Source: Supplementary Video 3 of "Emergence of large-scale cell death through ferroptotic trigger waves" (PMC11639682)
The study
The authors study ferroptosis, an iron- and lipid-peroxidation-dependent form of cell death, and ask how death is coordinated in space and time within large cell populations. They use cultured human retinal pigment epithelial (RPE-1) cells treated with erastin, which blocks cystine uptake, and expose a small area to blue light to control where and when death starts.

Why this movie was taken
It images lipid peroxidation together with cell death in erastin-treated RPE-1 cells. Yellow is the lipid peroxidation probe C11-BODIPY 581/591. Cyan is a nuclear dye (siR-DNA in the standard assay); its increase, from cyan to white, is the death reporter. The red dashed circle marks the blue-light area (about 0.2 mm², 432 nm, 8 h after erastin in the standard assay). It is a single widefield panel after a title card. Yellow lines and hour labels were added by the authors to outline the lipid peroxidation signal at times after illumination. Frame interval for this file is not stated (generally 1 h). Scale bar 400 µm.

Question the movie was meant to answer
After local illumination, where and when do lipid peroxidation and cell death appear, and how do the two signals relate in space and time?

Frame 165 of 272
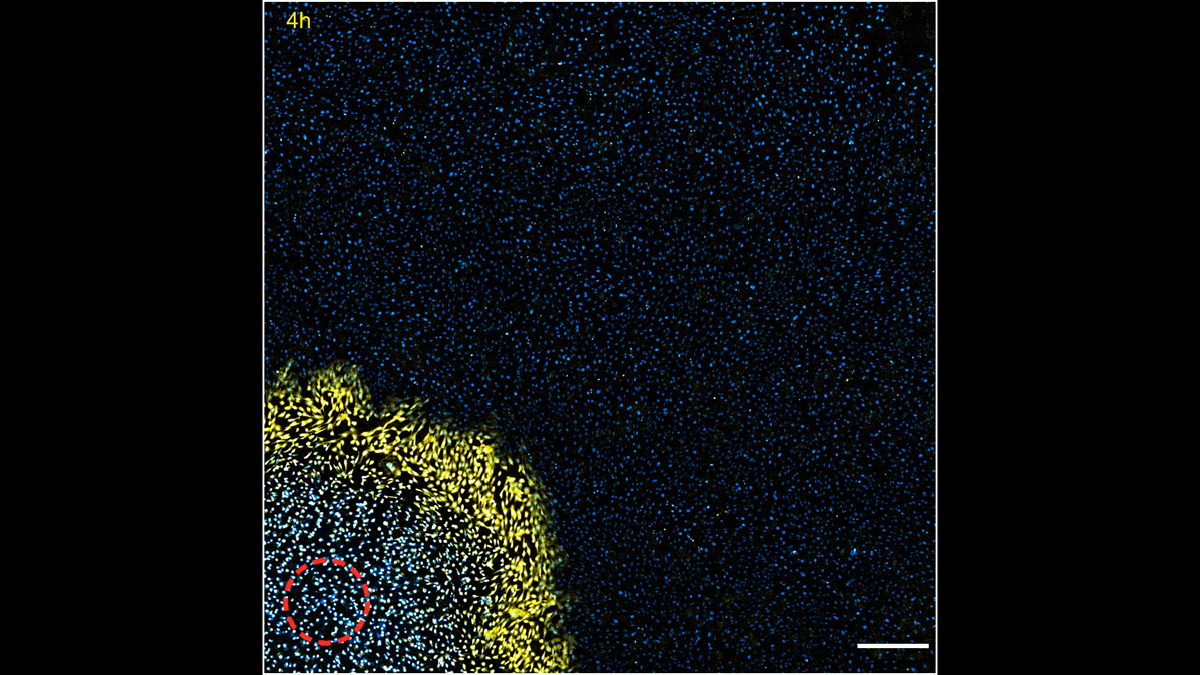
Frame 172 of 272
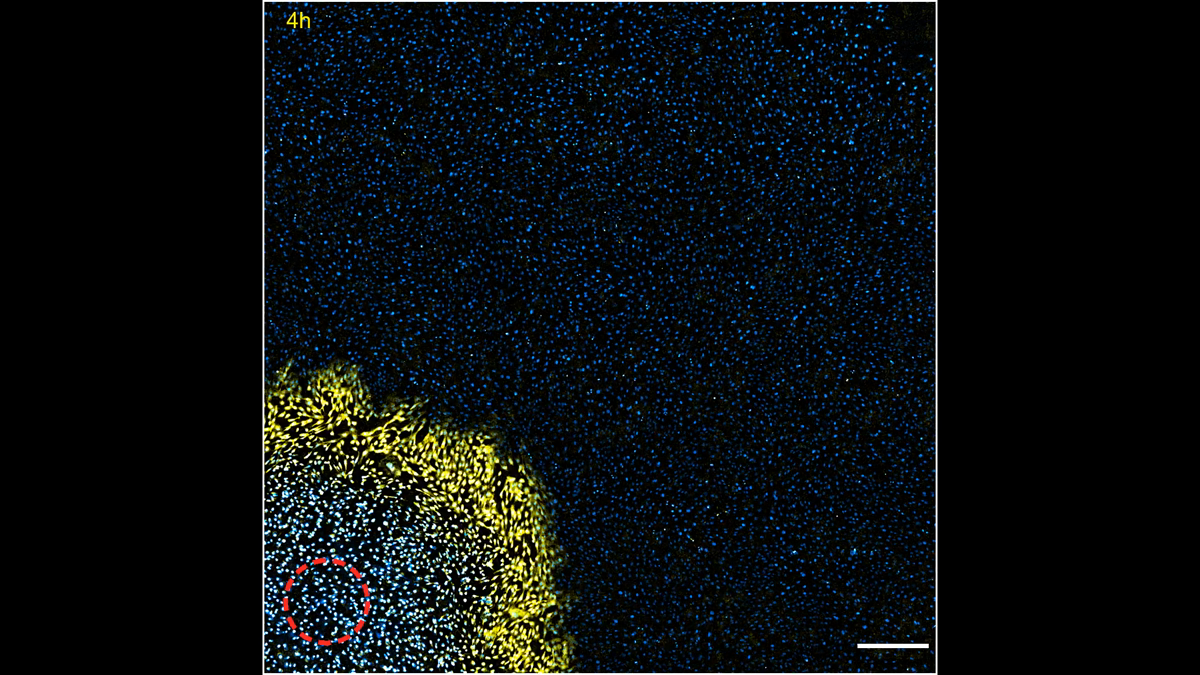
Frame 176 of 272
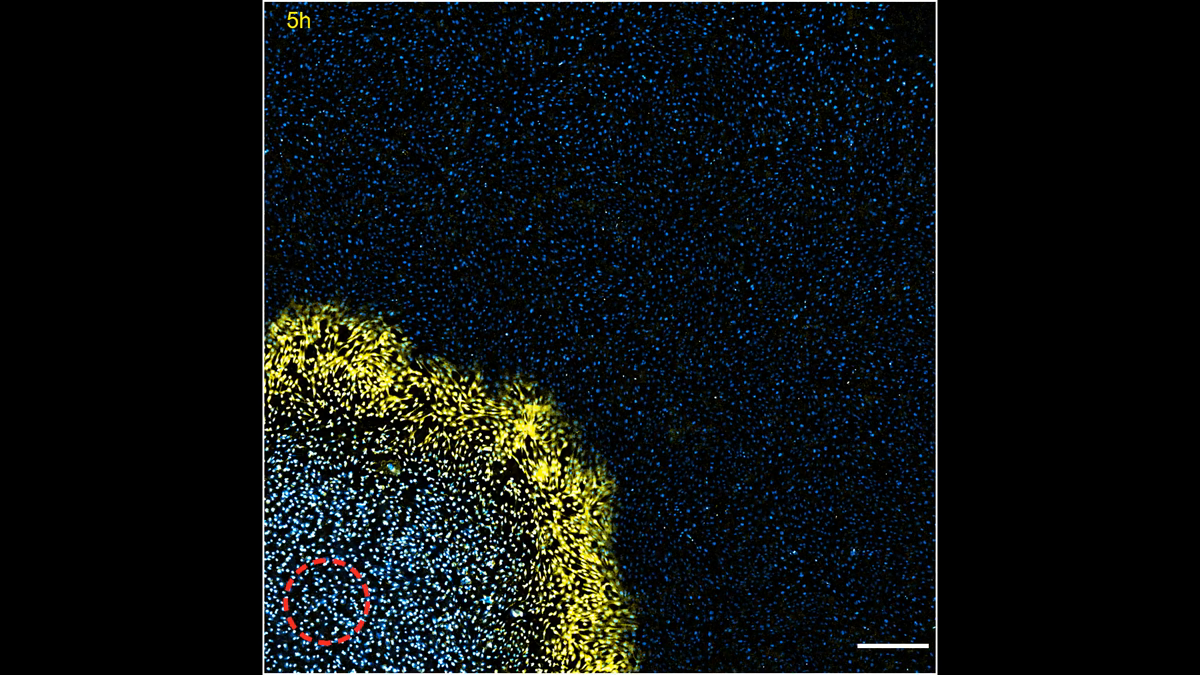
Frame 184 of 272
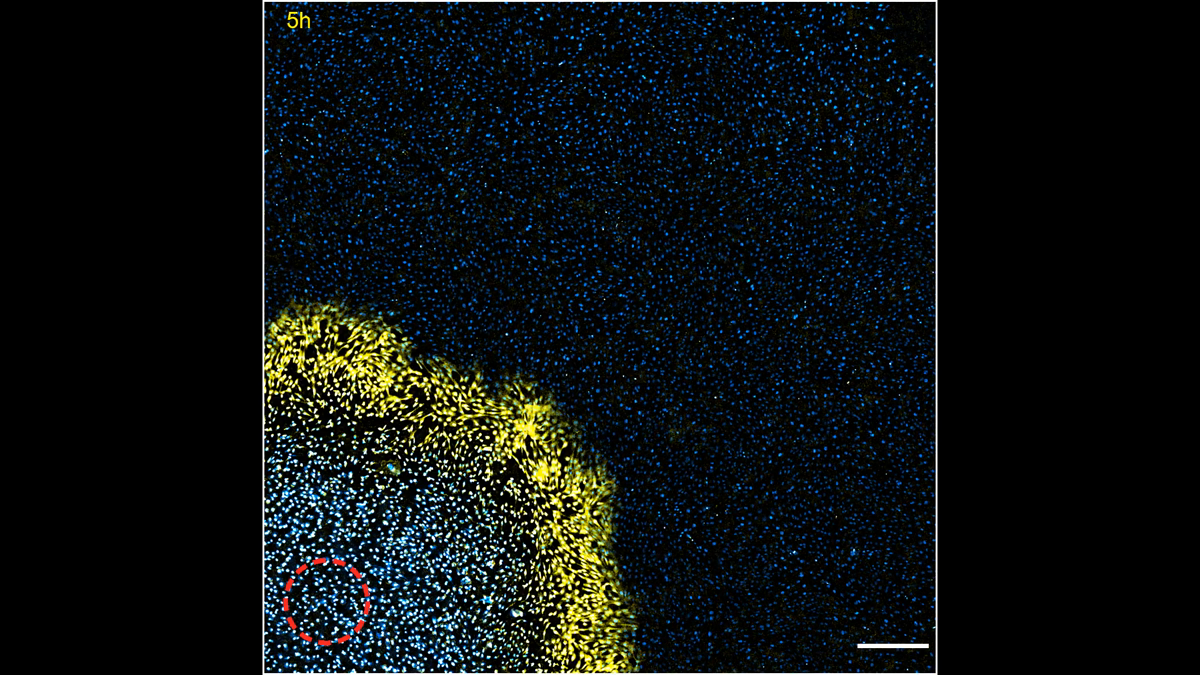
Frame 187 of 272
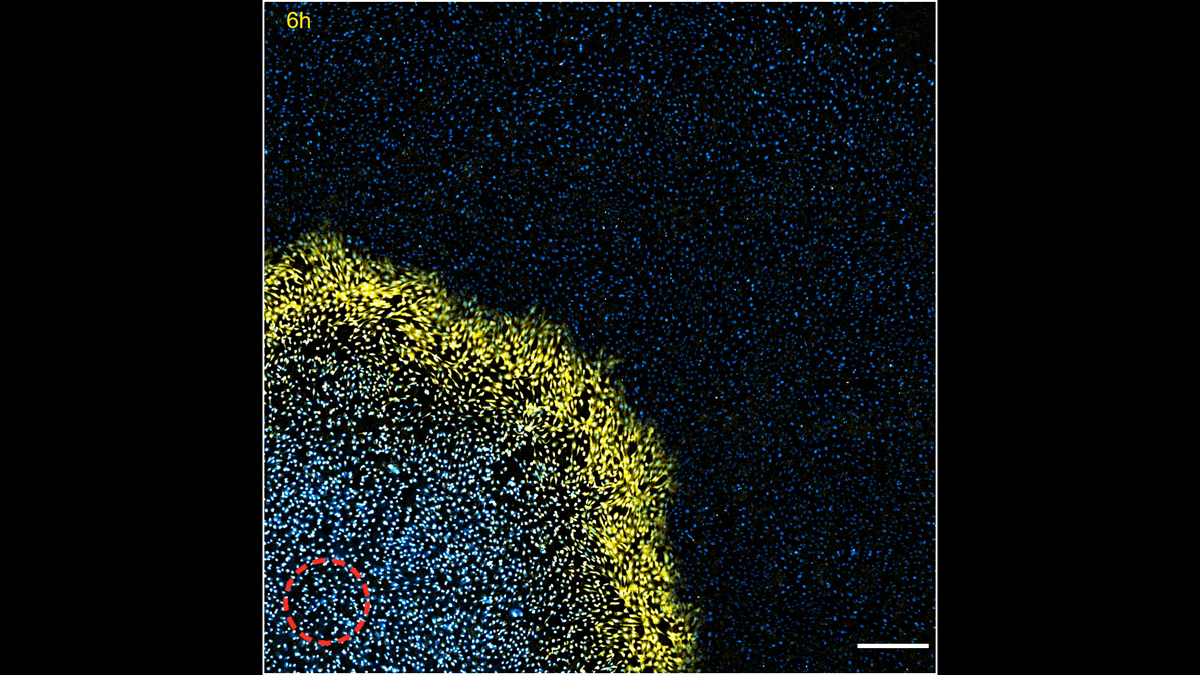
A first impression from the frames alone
The front repeatedly makes tooth-like lobes several hundred µm across, perhaps set by domains of aligned cells. The edge is scalloped from 4 h on. By 10 h the diagonal shows a row of lobes spaced several hundred µm apart by eye, and the outlines show new irregularities arising as older sharp ones fill. The tips look feathered by elongated oxidised cells, and cell orientation differs between stretches of the oxidised band. RPE-1 cells are known to form locally aligned domains when crowded. If peroxidation passes faster along a cell's long axis, or across certain contacts, each domain would advance at its own rate and the front would inherit the domain size. Alternatives are random variation in density or antioxidant reserve, or an instability of the front itself.

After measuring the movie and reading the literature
Death wave may run faster along aligned cells
In the two movies that show the oxidation front itself, the direction in which nuclei pointed before the wave started partly predicted where the front later ran ahead, but four cell-death fronts in three other movies did not clearly confirm it.

First, what does not support a broad claim. No movie changes cell alignment, so cause is untested. Of six fronts tested, only two show the effect clearly; of the four death fronts, the ERK2 panel fails its 45-degree control, the control panel is doubtful, and two are weak nulls at coarse resolution.

When blue light starts ferroptosis in RPE-1 cells, a band of lipid peroxidation sweeps outward. The movie holds only eleven distinct hourly images. In them the edge roughens from about 20 um rms at 1-2 h to 40-70 um rms from 3 h on, with relief of 180-320 um, several cells deep. Scalloping repeats in the CellROX movie. The first reader was right that the front is toothed. New teeth replace old ones in the main movie, where fine shape correlates 0.05-0.37 from hour to hour, but late teeth in the CellROX movie persist longer. No single tooth size emerged: spacing is about 80-850 um and the spectrum falls with no consistent peak.

The more interesting idea was that cell alignment matters. I measured nuclear orientation in the image taken before the wave, then asked how far the front later advanced through each place. Places whose nuclei pointed along the direction of travel were crossed faster: r=0.24 for lipid peroxidation (7 of 8 hourly steps) and r=0.52 for CellROX (8 of 8), against nulls of sd 0.07-0.08. In these two movies the 45-degree component, degree of order, density and brightness showed no association. Alignment predicted tooth height at arrival better than tooth height before, although in the CellROX movie the earlier height also correlated (0.15, p=0.04). Taller teeth did not go faster, against a simple front instability.

The effect is modest. Raw advance along versus across cells differs by ratios of 1.18 and 1.40 in the more ordered half, uncorrected for hour. Alignment accounts for about 6% and 27% of the corrected variance. In the main movie the 8-9 h step runs the other way, and nuclei from two or three hours before give non-significant values. Alignment might also mark another property, such as contacts or redox state; longer hops per cell are only a guess.

The paper draws these contours in Fig. 1 and Extended Data Fig. 4 and reports one speed; I found no analysis of front shape or orientation. A 2026 review describes ferroptotic spread along kidney tubules and heart fibres. What is left as new is a measured, local orientation bias in a flat culture, in two movies. Grooved substrates would test it.

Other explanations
1. Density sets local speed. FOR: density decides whether waves occur in several other lines (peer review file); single hourly steps reach r=0.36; Video 4 density beta 0.17. AGAINST: overall r=0.06 in both (p=0.37, 0.43), sign varies by hour, and alignment betas stay 0.28 and 0.55 with density included. Main cause 0.08; some contribution possible.
2. Measurement artefact (edge gradient read as orientation, or cells stretched by the wave). AGAINST: the front-free 0 h image gives as strong a result; null centred on zero; 45-degree component flat in both oxidation movies. FOR: the same style of control failed in the ERK2 panel, and a synthetic 30-degree field read 27.9. 0.12.
3. A hidden variable that varies with alignment (contacts, adhesion, cell length, redox state). Not excluded; about 0.25 as the true cause behind the association.
4. Random variation in ROS or iron state. The paper reports continuous distributions. Probably explains much of the remaining variance (inference, 0.85 as contributor); does not by itself predict an axis-specific link.
5. Intrinsic front instability. AGAINST: taller teeth do not go faster (r about -0.1 and 0.03, -0.01 to 0.05 by threshold). FOR: late Video 4 teeth persist and its roughness is higher, 46-60 um from 5 h (threshold 35). Main cause 0.07.
6. Front inherits one domain size. AGAINST: no preferred tooth spacing, and orientation correlation has no single scale, falling below half within about 30-44 um with a tail to 440 um that partly reflects a small global mean. 0.12.
7. Tile seams: not tested separately.

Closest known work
PMC13503882 (2026 review, opened in passages; nearest): ferroptotic spread runs along kidney tubules, and ferrostatin-1 suppresses spread of cell death along aligned myofibres after focal heart injury (its ref. 94, primary paper not found). Same: spread follows tissue alignment. Left as new: measured local front advance against pre-wave cell orientation in a flat culture without anatomical channels, in 2 oxidation movies.
PMC11639682 (source, opened): same movies and contours, constant speed, no front-shape or orientation analysis found.
PMC11947162 (opened by word search): title and abstract report spread through close membrane contacts; no relevant passage on orientation or wave direction returned.
PMC13440254 (opened by word search): review of propagative signals; nothing on orientation returned.
PMC4459200 (abstract only): cardiac impulse fastest along the long axis of aligned cells; same principle, different wave.

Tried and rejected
Single tooth size: not found. Growing teeth: not found; persistence weak in the main movie, stronger late in Video 4. Density as main cause: no overall association. Orientation from images with the front in view could be biased, so it was repeated on front-free 0 h images. Earlier main-movie frames h-2 and h-3: non-significant. Death fronts: one failed control, one doubtful, two weak nulls. In the main movie a more ordered sheet is not faster as such (order beta -0.11). Papers on RPE-1 nematic order or ferroptotic front roughness: none found. Sampled points overlap heavily, so point counts are not independent; p values come from shifts of the field or along the contour. Several analyses were tried and p values are not corrected for this.

